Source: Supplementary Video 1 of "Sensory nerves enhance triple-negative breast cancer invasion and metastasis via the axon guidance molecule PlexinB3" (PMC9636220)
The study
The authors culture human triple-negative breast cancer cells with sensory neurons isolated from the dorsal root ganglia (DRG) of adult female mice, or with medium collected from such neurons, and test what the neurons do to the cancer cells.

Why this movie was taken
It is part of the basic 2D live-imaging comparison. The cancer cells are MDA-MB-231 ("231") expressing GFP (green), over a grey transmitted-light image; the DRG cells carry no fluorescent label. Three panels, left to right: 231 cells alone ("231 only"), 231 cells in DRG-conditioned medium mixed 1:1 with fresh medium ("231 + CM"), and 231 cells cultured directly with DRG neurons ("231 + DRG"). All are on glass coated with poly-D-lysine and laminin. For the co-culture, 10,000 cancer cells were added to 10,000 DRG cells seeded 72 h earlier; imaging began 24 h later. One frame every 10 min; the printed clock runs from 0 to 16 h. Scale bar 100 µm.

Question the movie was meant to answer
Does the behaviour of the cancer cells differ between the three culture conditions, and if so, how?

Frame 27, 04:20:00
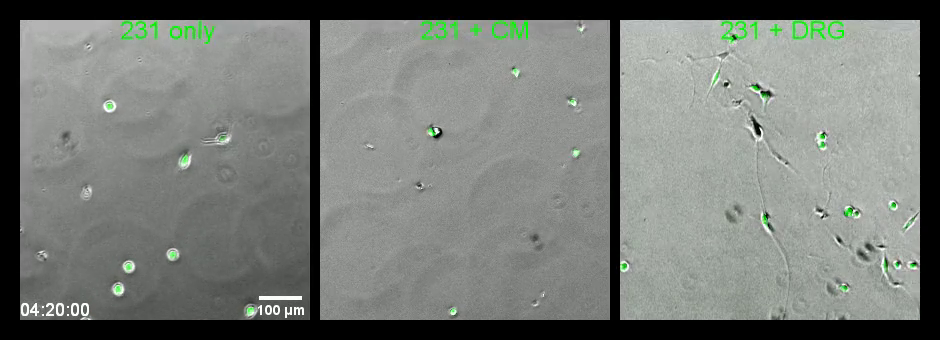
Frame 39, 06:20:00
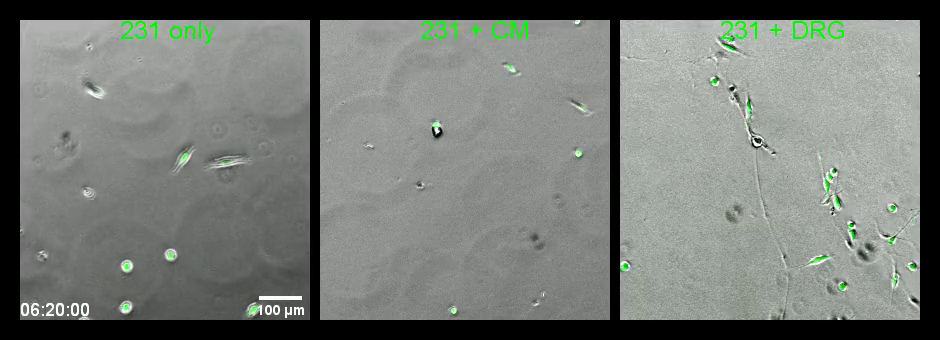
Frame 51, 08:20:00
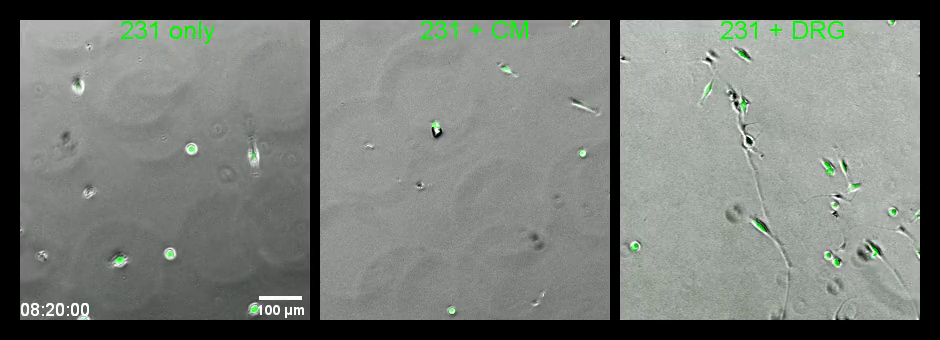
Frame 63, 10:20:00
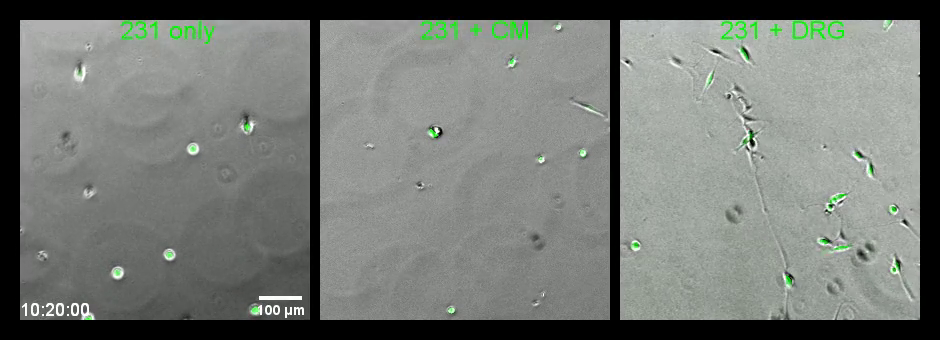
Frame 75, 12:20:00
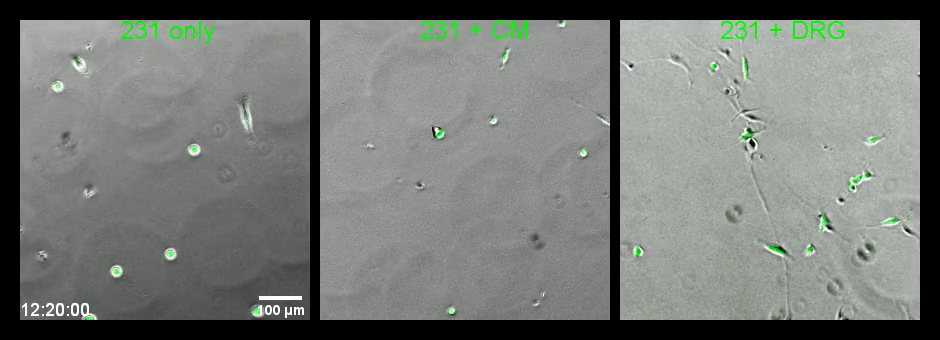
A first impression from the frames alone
The guided cancer cell shuttles within one stretch of neurite instead of wandering along all of it. The notes record repeated reversals but not their confinement. After its first outward run (by 04:20) the cell never returns to the soma. It stays on or beside a stretch of roughly 100-150 µm (my estimate against the scale bar) around the bend for more than 11 h, and ends there. Random two-way travel on a uniform track should occasionally reach the soma. Possible explanations are a local adhesive patch, a varicosity or branch point, curvature sensing at the bend, or material the cell left on its earlier passes. In other systems, cells on lines can oscillate between self-made or geometric boundaries. Applying that here is a guess, and this is one cell.

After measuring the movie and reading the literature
Cancer cell sometimes snaps back to nerve fibre
One breast cancer cell stayed on or beside the outer part of a nerve fibre for over 11 hours, but no more narrowly than its own random movement could explain; it left the fibre on short excursions, and three of its seven sudden collapses of shape carried it back towards the same region.

The first reader saw a GFP-labelled breast cancer cell run out along a sensory neurite and then shuttle in one stretch near the bend for more than 11 h. Tracking confirms the outline. From frame 27 to 96 the cell stays 185-341 µm along the neurite and never returns to the soma; panel drift is negligible.

The inference of confinement fails its test. Walks resampled from the cell's own steps reach the soma in only 13-42% of runs and stay in an equally narrow band in 7-58%. In two dimensions P is 0.08-0.46, and none of 18 long tracks in the three panels is confined at P<0.05. This is one cell on one neurite.

The description also needs correcting: the cell sometimes leaves the track. It goes more than 25 µm off twice, to 85 and 35 µm, both to the right; five further episodes above 15 µm are close to cell half-width. In the largest, a thin process still joins it to the neurite, and GFP fills that process to the neurite just before the cell collapses into a ball. In other episodes the GFP link to the neurite is clear (frames 58-60, 88) or absent (78-82, 86).

Do collapses return it to one place? A rule blind to position found seven. Three clearly bring it back (frames 44, 56, 83), one carries it away (48) and three hardly change its distance. Their positions are closer together than chance in two dimensions (p=0.03) but not along the neurite (p=0.19). My earlier tighter value used frames chosen by eye and is withdrawn.

So the restricted range needs nothing beyond limited wandering. On top of that, a cell can keep its rear on the fibre while probing beside it, and be drawn back when its front lets go. The process and the return are seen; the forces, the weaker front grip and the reason for the place are untested. Adhesive patches, footprints and curvature remain open, with no evidence favouring any.

In Video 2 one control cell also trails a thread, 146 µm long, from a neurite crossing, but rounds up in place without returning.

The paper reports fibre tracks, speed and shape (Figs 3 and 5, Supplementary Fig. 2), and analyses only cells off the fibre for at least 5 h, so short excursions go unreported. Stretch, adhesion failure and recoil are known in MDA-MB-231 as slingshot migration. What remains is three similar-looking events from a neurite in one cell: a new case of a known kind, of low interest.

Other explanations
1) Persistent random walk with limited time: sufficient for the restricted range and the missing soma visit; about 60% as the whole explanation of the confinement, and compatible with the excursions.
2) Local adhesive patch, varicosity or branch point: about 20%. A bead lies at the process base at frame 40 but had moved there, so it is not a fixed landmark; no stain exists. Partial 2D clustering (p=0.03) is for it, 1D clustering (p=0.19) against.
3) Self-laid footprint (as in PMC8257581): about 10%. Not tested directly; abrupt collapse and excursions onto bare glass fit it less well.
4) Curvature sensing at the bend: about 5%; no second bend or straight control to test it.
5) Thread at frames 38-41 is a neurite branch pulled out: about 15%; not excluded before frame 42, disfavoured by GFP at 42-43.
6) Track swap or drift: I saw no ambiguity for this cell in the frame-by-frame crops, and drift is ≤0.2 px.

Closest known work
Nearest opened: PMC6414652 (in part), slingshot migration, MDA-MB-231 included: stretch, adhesion failure, sudden recoil, either direction in cells with bidirectional extensions. Differs: deformable synthetic fibres, matrix recoil, usually trailing-edge failure. Left as new: only that something similar-looking happens from a sensory neurite, in 3 collapses of one cell.
PMC8257581 (opened in part): MDCK cells oscillate on 1D lines through their own footprints. Same: bounded two-way travel. Differs: cell type, printed line, mechanism shown.
PMC10937189 (opened in part): glioma leaders linked to neurons by N-cadherin filamentous connections; no recoil in passages read.
PMC7000531 (opened in part): cervical cancer cells along DRG neurites; no recoil in passages read.
Search summaries only, not opened: PMC12392504 (MDA-MB-231 hopping on two-state patterns), PMC10165398 (rounding on loss of adhesion).

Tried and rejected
Dropped: the claim of one tight home spot. Hand-picked frames gave SD 11-16 µm, p 0.02-0.03; the position-blind rule gave SD 29 µm, p 0.19 along the neurite and p 0.03 in 2D.
Dropped: the claim that about 22% of path length is recoil. The three returning jumps sum to 146 of 857 µm (about 17%), and jumps away also add path.
Dropped: a co-culture-specific recoil rate. The detector gave 12 candidates in co-culture and 0 in the other two panels of Video 1, but several are identity swaps. In Video 2 it fired 8 times in monoculture panels and 5 in DRG panels; the monoculture example viewed is not a recoil. That run also used a scale 12% too large.
Long tracks in all three panels: none of the 18 is confined at P<0.05.
Not possible here: other neurites of known shape, adhesion stains, force, faster frames.

